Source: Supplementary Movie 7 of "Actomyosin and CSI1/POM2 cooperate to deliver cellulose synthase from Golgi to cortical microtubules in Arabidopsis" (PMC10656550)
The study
The authors use live-cell imaging, mutants and inhibitors in Arabidopsis seedlings to ask how cellulose synthase complexes leave the Golgi on their way to the plasma membrane, and what the cytoskeleton does in this.

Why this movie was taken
To view Golgi bodies together with both cytoskeletal systems in a living cell. The plant is a triple-marker line made by crossing, with no inhibitor treatment mentioned; by the paper's default, the cell is an epidermal cell near the base of a 4-day-old dark-grown hypocotyl. GFP-STL2 (green) labels the Golgi, typically ring-shaped; mCherry-TUA5 (magenta) labels cortical microtubules; CFP-fABD2 (cyan) labels actin filaments. Single merged panel, spinning disk confocal. The printed clock runs from 0 to 40 s over 9 frames, so about 5 s apart if evenly spaced. Scale bar 2 µm. The yellow arrow and arrowhead were added by the authors to point out the green signal being followed; the heading printed on the frames is also theirs.

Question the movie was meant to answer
How does the GFP-STL2 signal change in position and shape over time, and where is it relative to the actin filaments and microtubules?

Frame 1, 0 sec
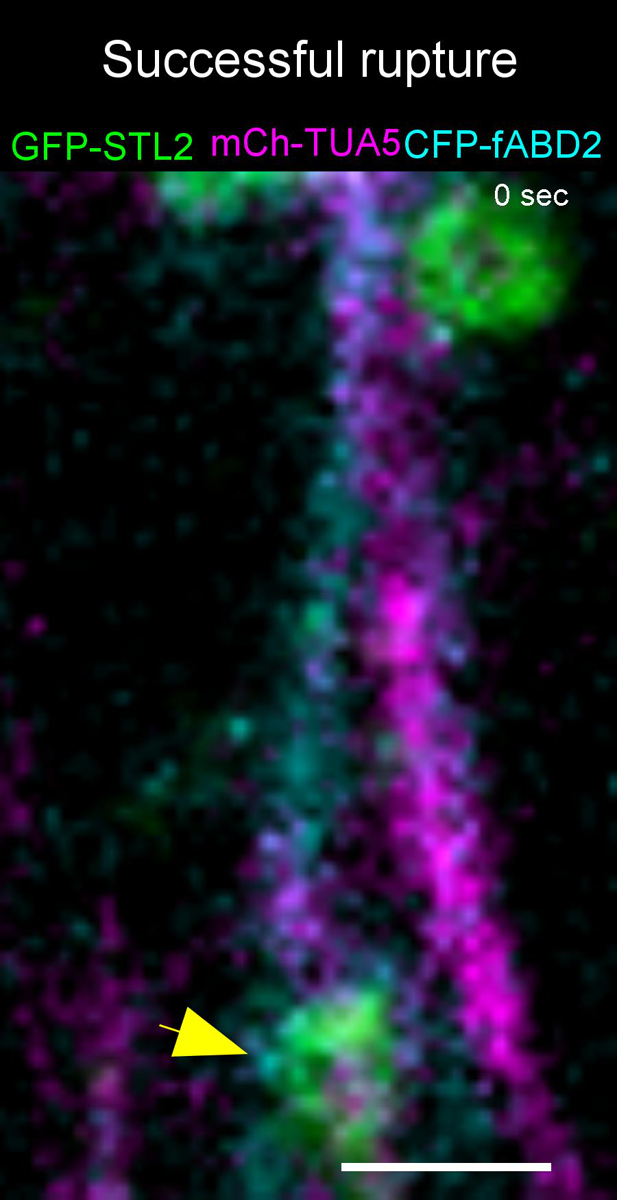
This is the cell cortex, where the Golgi supplies the machinery that builds cellulose. Cellulose synthase complexes are assembled in the Golgi with help from the STELLO proteins [PMC4906169], and other work shows they also occupy small compartments that pause on cortical microtubules, some of which deliver them to the plasma membrane [PMC3952479]. GFP-STL2 sits mainly in the Golgi, so it reports Golgi membrane rather than the synthases themselves. Plant Golgi bodies are separate, mobile stacks: myosins carry them along actin, and they can pause at cortical microtubules [PMC3952479]. The experiment asks whether a Golgi caught between these two systems is reshaped, and whether part of it comes away; the printed "rupture" is the authors' reading, not yet something seen.

At the start, actin and a bright microtubule bundle overlap, then diverge. The arrowed Golgi lies along the actin-rich branch, where a second, fainter TUA5 strand runs too, so it already touches both systems although it is roughly a micrometre from the bright bundle. Its STL2 signal is uneven and drawn out along the branch, whereas the neighbour beside the shared tract is a rounder ring about 1.5 µm across with a dim centre, as expected for cisternae seen face-on. The arrowed body may already be under tension, but a tilted stack could look the same. No fragment has visibly separated from it.

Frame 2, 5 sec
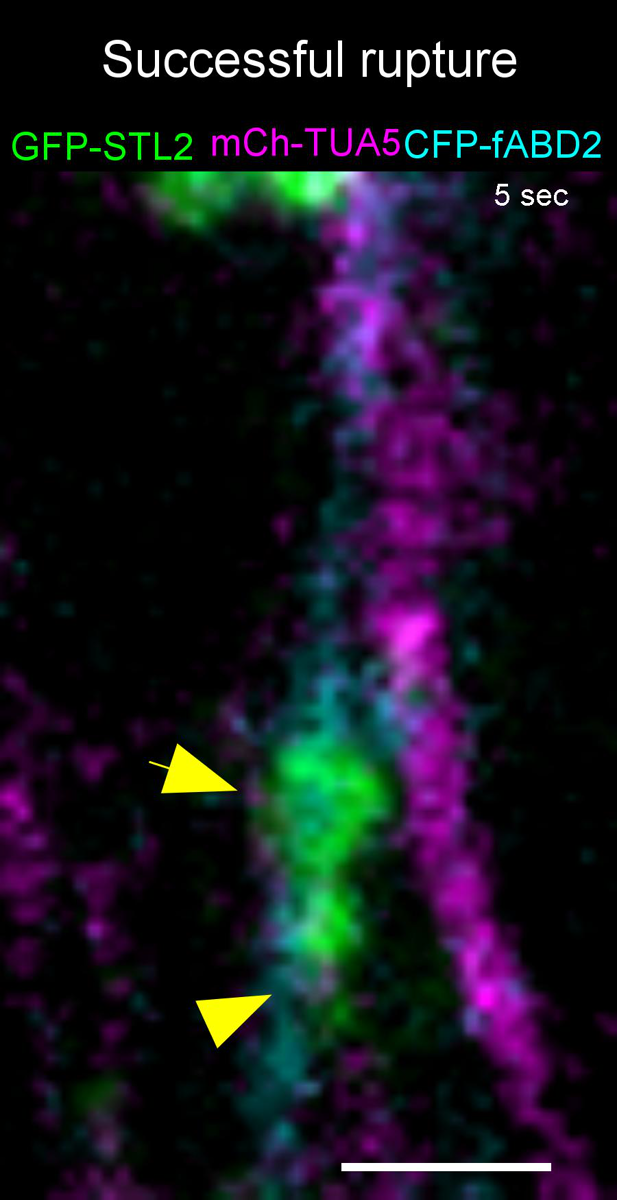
The arrowed Golgi is now travelling, and it is being deformed as it goes. In about 5 s its main body has moved roughly 2.5 µm along the actin branch toward the actin-microtubule junction, averaging near 0.5 µm/s. That speed and path fit myosin-driven transport, though no motor is labelled. STL2-marked membrane trails behind the rounded body as a narrower tail, about 1 µm long, with a bright knot and a faint tip near the arrowhead. STL2 signal still bridges the two, so this is stretching, not separation.

A tail like this suggests that the rear meets resistance while the body is pulled. What resists is unclear: the tail lies where actin and the fainter TUA5 strand run within about 0.3 µm of each other, too close to say which it touches, while the bright microtubule bundle runs close to the leading body instead. A small second compartment following behind could look similar. The neighbouring ring-shaped Golgi has left its position, so Golgi movement here is not confined to the arrowed one.

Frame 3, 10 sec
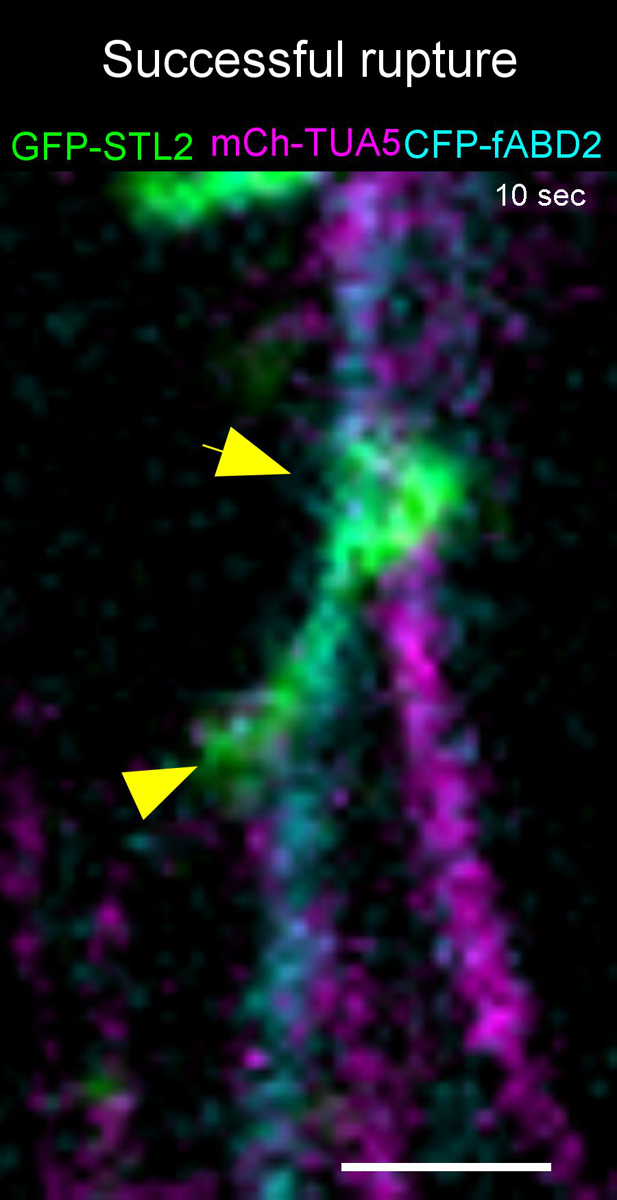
The arrowed Golgi is being drawn out further while still in transit. Its main body moved nearly 3 µm along actin in about 5 s, roughly 0.6 µm/s and slightly faster than before, and now sits where the actin branch meets the microtubule bundle, overlapping both. The STL2 tail has lengthened to about 2 µm and thinned. Its middle is faint and overlaps actin, but STL2 signal never falls to background along it, so a continuous membrane bridge is likely and rupture is not shown.

The tail's end has also moved forward, by more than 2 µm, so it is being towed against resistance or was held only briefly. Drag, a weak attachment or motors pulling unevenly could each stretch it. The end now veers off the main actin branch and away from the bright microtubule bundle, so that bundle is not anchoring the tail. It follows the line of the fainter TUA5 strand, however, and has arrived near that strand's visible end. A microtubule that the tail slides along and then catches on is therefore a plausible source of resistance. The bright bundle could now be touching the leading body.

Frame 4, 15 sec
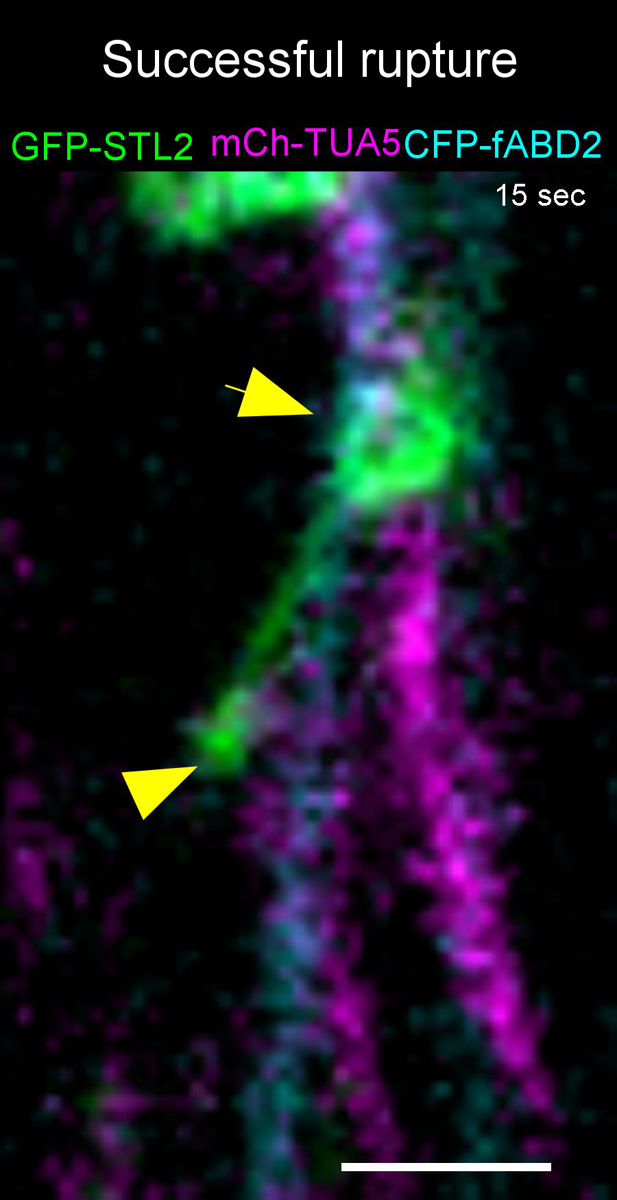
The Golgi is now stretched between a slowing body and an end that stays put. The body advanced only about 0.7 µm in roughly 5 s (near 0.14 µm/s, down from about 0.6), while the tail's end barely moved. The tail lengthened by a similar amount, to about 2.5 µm, as expected if its end is held and the body pays out membrane. STL2 signal now forms a thin, straight tubule from body to tip, so nothing has ruptured. Its straightness suggests tension, which may be part of what slows the body.

Only the upper tubule runs beside actin; the rest crosses space away from the main branch. Its end has condensed into a compact spot within about 0.3 µm of the end of the fainter TUA5 strand, where a small TUA5 patch adjoins it. That makes this strand the best visible candidate for what holds the end, although contact is not resolved and no linker is labelled. The body, a clearer ring again, sits on the shared actin-microtubule tract, where microtubule contact could also be slowing it.

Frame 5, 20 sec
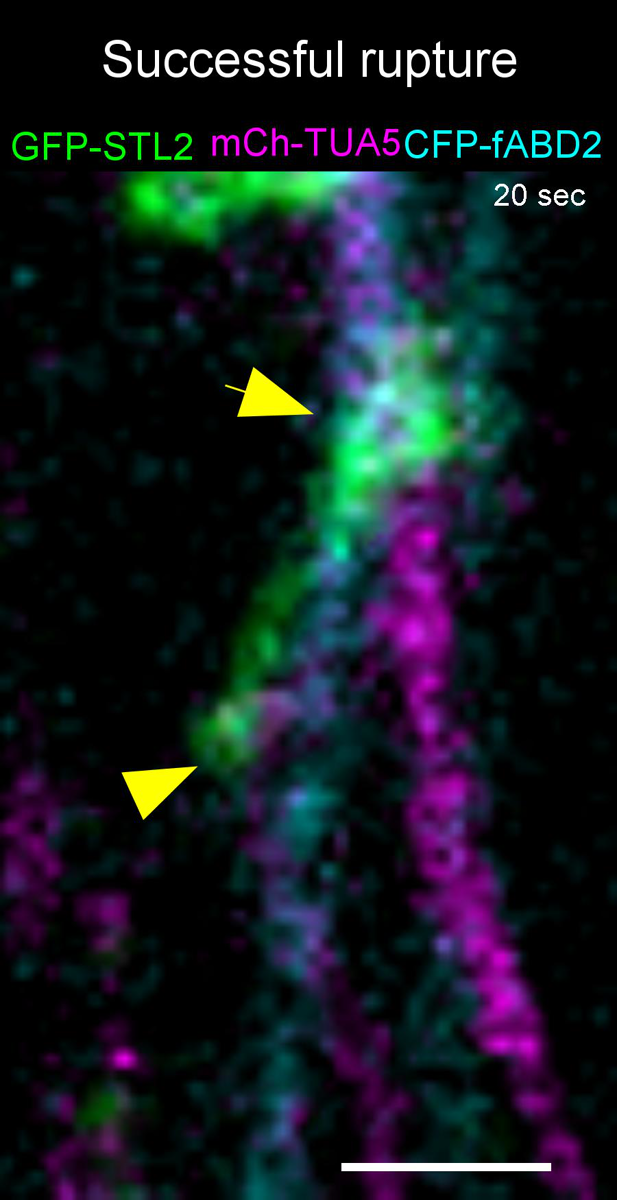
The Golgi has stalled, and its deformation now involves the body as well as the tail. Neither end made clear headway in these 5 s: the body stays on the shared actin-microtubule tract and the tail's end shifted by no more than about 0.1 µm, so the stretch holds near 2.5 µm. The body still has a dim centre but is drawn out along the tract, to nearly twice as long as wide, and tapers toward the tubule. Opposing pulls, with membrane being fed into the tail, could do this, although a tilting stack would look similar.

The tubule is broader, dimmer and slightly bowed, so tension may have eased rather than built up. Its STL2 signal is weakest just behind the body, where it meets actin, but no clear gap has opened. Beside the tail's end, the small TUA5 patch persists from the last frame at the end of the fainter microtubule strand. That strengthens the case for a local microtubule anchor. The fABD2 speck there is poor evidence for actin, because one stood at the same spot before the tail arrived.

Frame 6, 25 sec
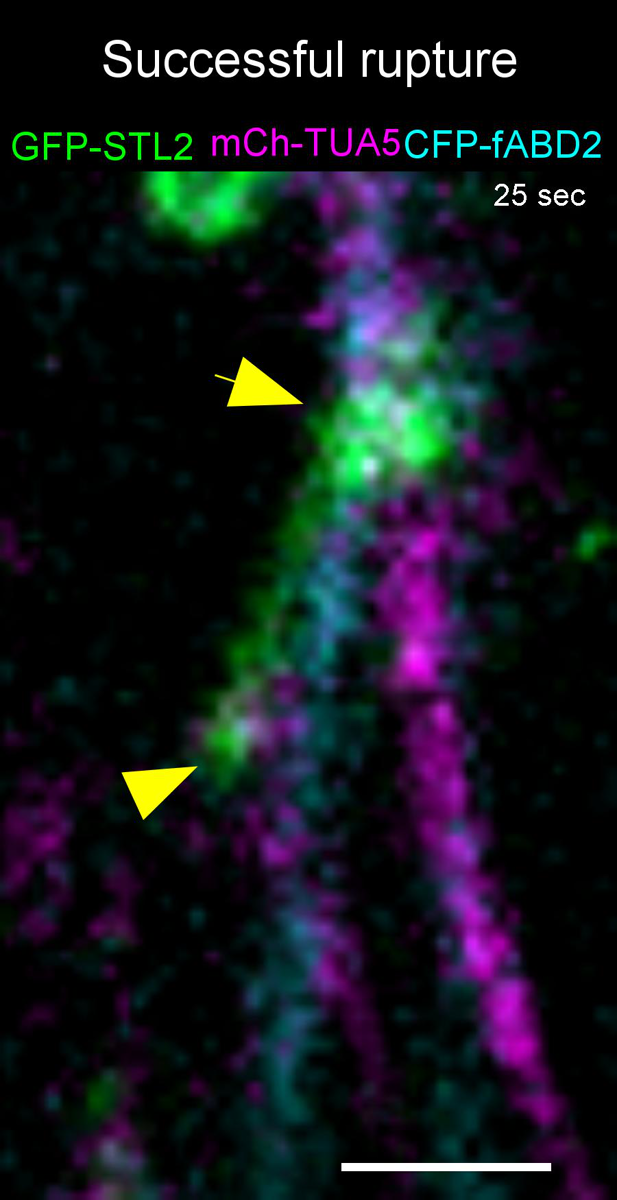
The Golgi remains stalled and tethered to its tail, but its body has recovered a compact shape. Body and tail tip each moved by no more than about 0.1-0.2 µm, and the STL2 tubule still spans roughly 2.5 µm. The weak stretch just behind the body has partly filled in, and the tubule is again straight, dim and continuous, joining the body's flank just outside the actin branch. The last frame's weak spot was therefore not a break in progress, and the body's elongation was either elastic or a passing tilt of the stack.

The tip has now held its place for about 10 s, and the TUA5 signal adjoining it is at its clearest so far, in line with the fainter microtubule strand. Persistence together with position favours a real attachment to a microtubule over actin, whose main branch lies nearly a micrometre away, but co-location does not prove a link. Nearby Golgi signal has changed position and now shows part of a ring, so the standstill is local, not a general halt in Golgi movement. Contact with the bright bundle, tension from the tail, or both could be holding the body.

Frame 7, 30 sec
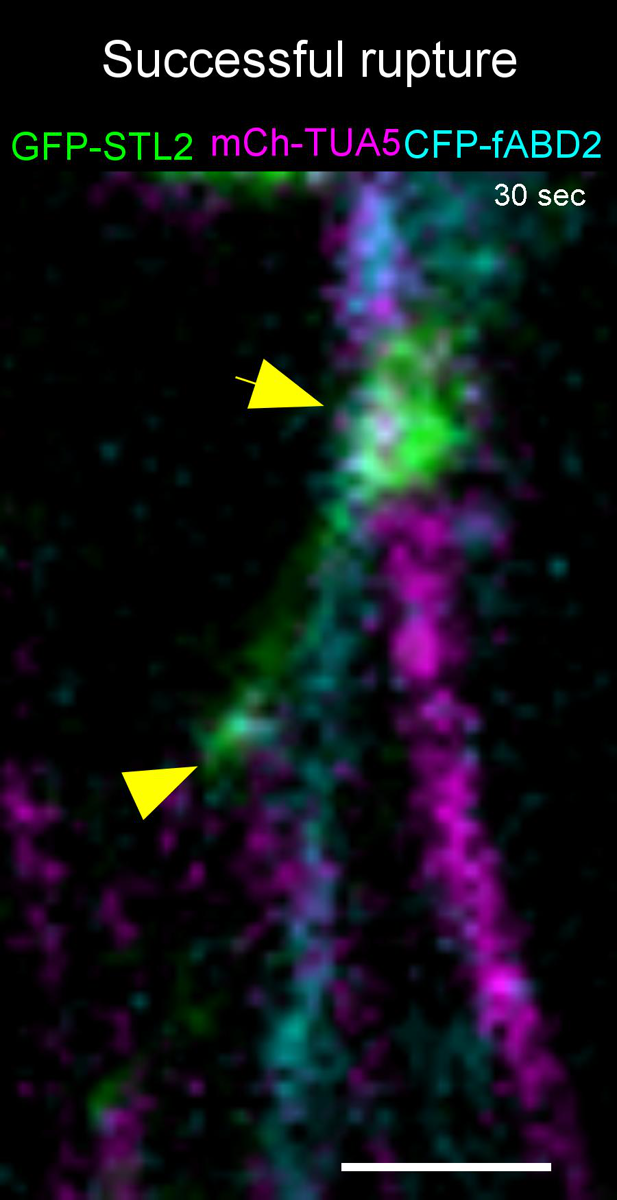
The connection between the Golgi body and its tail is fading, although the Golgi is hardly moving. The body shifted only about 0.2 µm, toward the microtubule-rich side of the shared tract, and the tail's end moved by no more than that, so the tubule still spans about 2.5 µm. The STL2 tubule lost about a quarter of its signal, mostly in the half nearer the body, without lengthening or measurably narrowing, so simple further stretching is a poor explanation. The tip dimmed too while the body brightened slightly. STL2-marked membrane may be flowing back into the body, although a small focus shift could also dim the tail. Faint signal still links the two, so separation is not shown.

The body is again drawn out along the tract, over the upper end of the bright microtubule bundle, which fits shape changes that come and go while it is held. At the tip, the TUA5 patch is fainter than in the last frame, but the strand leading to it is still there, so a microtubule anchor is not ruled out. The fABD2 speck over the tip is no new contact, since it has kept the same position since before the tail arrived.

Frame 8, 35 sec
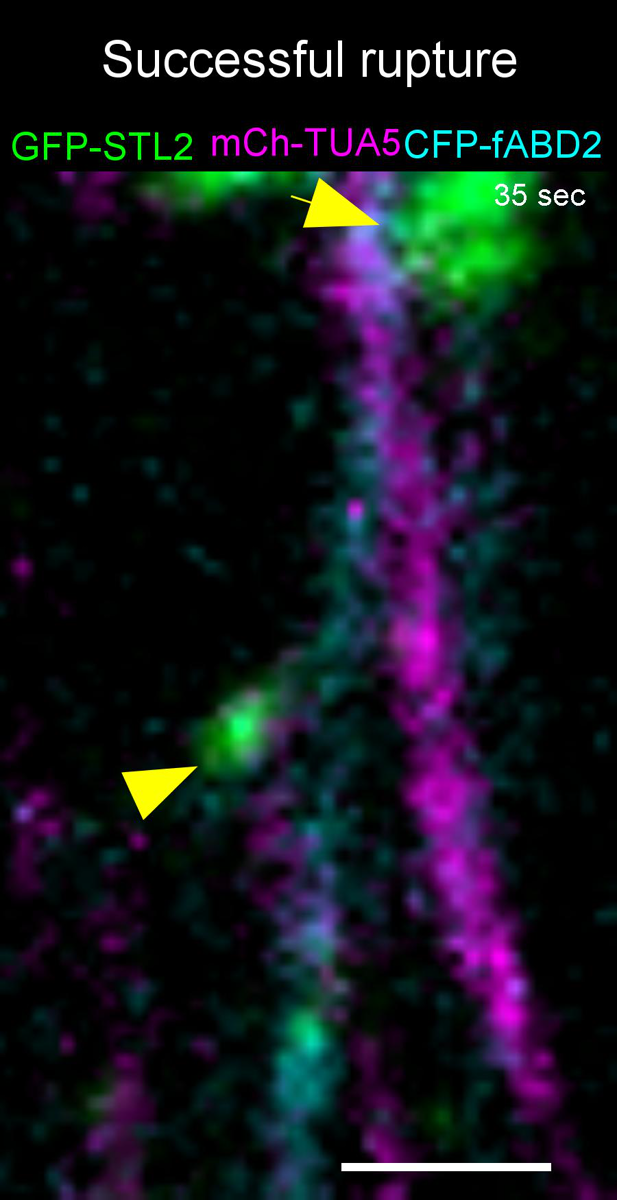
The Golgi appears to have broken in two: its body has resumed travelling while the tail's end stays behind as a separate STL2-marked compartment. The body moved roughly 2 µm in about 5 s (near 0.4 µm/s, close to its earlier runs), leaving the microtubule bundle for the fABD2-labelled zone beside the shared tract, so actin-based transport probably pulled it free. It now reaches the field's edge, so its full shape is hidden and its identity rests partly on the authors' tracking.

No STL2 signal spans most of the gap, although a tubule too thin to detect cannot be excluded. The remnant barely moved and brightened by about half. It is slightly elongated, about 0.75 by 0.45 µm at half its brightness, with a short stub pointing along the former tubule. That fits a severed tubule recoiling into it, although the gain only restores the brightness it had at 10-15 s, so a return to focus is also possible. The remnant still sits beside the end of the fainter TUA5 strand, while the bright microtubule bundle lies over 1.5 µm away. fABD2 signal between remnant and actin branch is no stronger than in earlier frames. A microtubule is therefore the more plausible tether, but not a proven one.

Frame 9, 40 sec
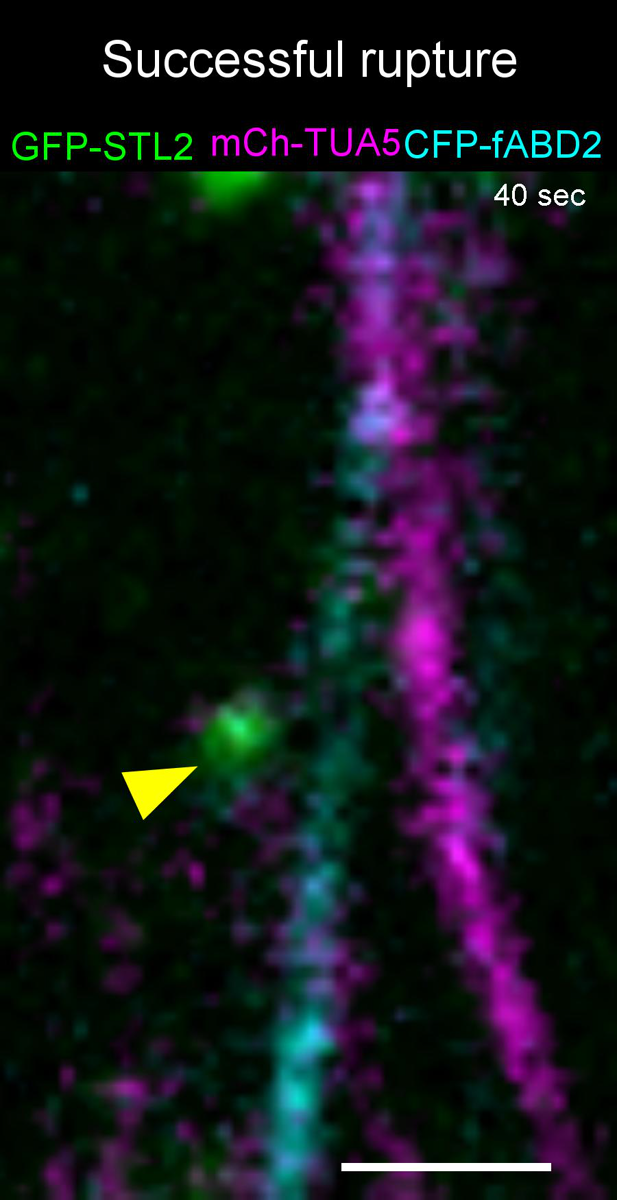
The split now looks lasting on this timescale: the Golgi body has left the field while the STL2-marked remnant stays where it was. The body must have cleared roughly another micrometre in 5 s, consistent with continued transport, though it could also have dropped out of focus. The remnant moved less than about 0.1 µm and is rounder, about 0.55 µm across at half its brightness, with no STL2 strand leading from it. Membrane still joined to a departing Golgi should have been drawn out or towed, so independence is the simpler reading.

The actin branch runs about 0.9 µm from the remnant, with a dark gap between, and the bright microtubule bundle is nearly 2 µm off. The fainter TUA5 strand still points to the remnant, although its signal close by is now weak. What the remnant has stayed beside is therefore the end of a faint microtubule strand, which is consistent with a microtubule tether but does not show one. Whether this remnant carries cellulose synthase is not shown, since only STL2 is labelled here.

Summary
Plant Golgi stacks ride actin through the cell cortex, where they supply cellulose synthase complexes. Here one STL2-marked Golgi was stretched between transport and a held rear, then apparently divided. From 0 to 10 s it travelled along the fABD2-labelled actin branch at about 0.5-0.6 µm/s, consistent with myosin transport, and drew out an STL2 tail. The tail's end was first towed along the line of a faint TUA5 strand; from about 10 s it stayed beside that strand's end. The body slowed by 15 s where actin meets the bright microtubule bundle, and stayed nearly still until 30 s, joined to its tail by a tubule about 2.5 µm long. During this stall the body alternated between elongated and compact shapes. By 30 s the tubule had faded without lengthening. By 35 s the body had moved off at about 0.4 µm/s, leaving a compact remnant about 0.55 µm across at half its brightness. At 40 s the remnant was still there and the body was out of view.

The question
The movie answers this well for shape and position, and partly for cytoskeletal attachment. The Golgi signal moves along actin (0-10 s), becomes a body with a tubular tail (5-30 s), stalls on the shared actin-microtubule tract (15-30 s), and ends as a departing body and a stationary remnant (35-40 s). Separation falls between 30 and 35 s, but the break itself is not captured, and an undetectably thin link cannot be excluded. The body overlaps actin for most of its visible path and reaches the bright microtubule bundle only at the junction. The tail's end lies off the main actin branch and the bright bundle, but within about 0.3 µm of the end of the fainter TUA5 strand. The fABD2 speck at the same place was there before the tail arrived, so it is not evidence of new actin contact. Microtubule anchoring is therefore the better supported reading, though contact is not resolved.

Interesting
1. The tubule and tip dimmed by 30 s, before the body resumed travelling, while the body brightened slightly. Membrane flowing back or constriction near the body may prepare the break, with pulling only finishing it. Confidence is low, because focus drift could do the same. Faster z-stacks, with labelled candidate fission proteins, would test this.

2. The tail's end held its place for about 30 s beside a faint microtubule strand. The link may be CSI1, which ties cellulose synthase to microtubules and labels small synthase compartments [PMC3952479]: in a companion movie an mCherry-CSI1 spot sits at a tail's end and stays with the remnant. In another, a Golgi that reversed kept its tail's end nearer TUA5 than actin. Confidence is high for the immobility and moderate for the microtubule. Depolymerising actin or microtubules separately would help. In a further companion movie such a remnant carries tdt-CesA6, so cargo is likely here but not shown.

3. The body stalled at the actin-microtubule junction and changed shape reversibly there. Microtubule contact may act as a brake, or tail tension may stop it. Confidence is moderate for the stall, but this is one event. Comparing pauses of tailed and untailed Golgi at such junctions, or severing tails by laser, would separate the two.

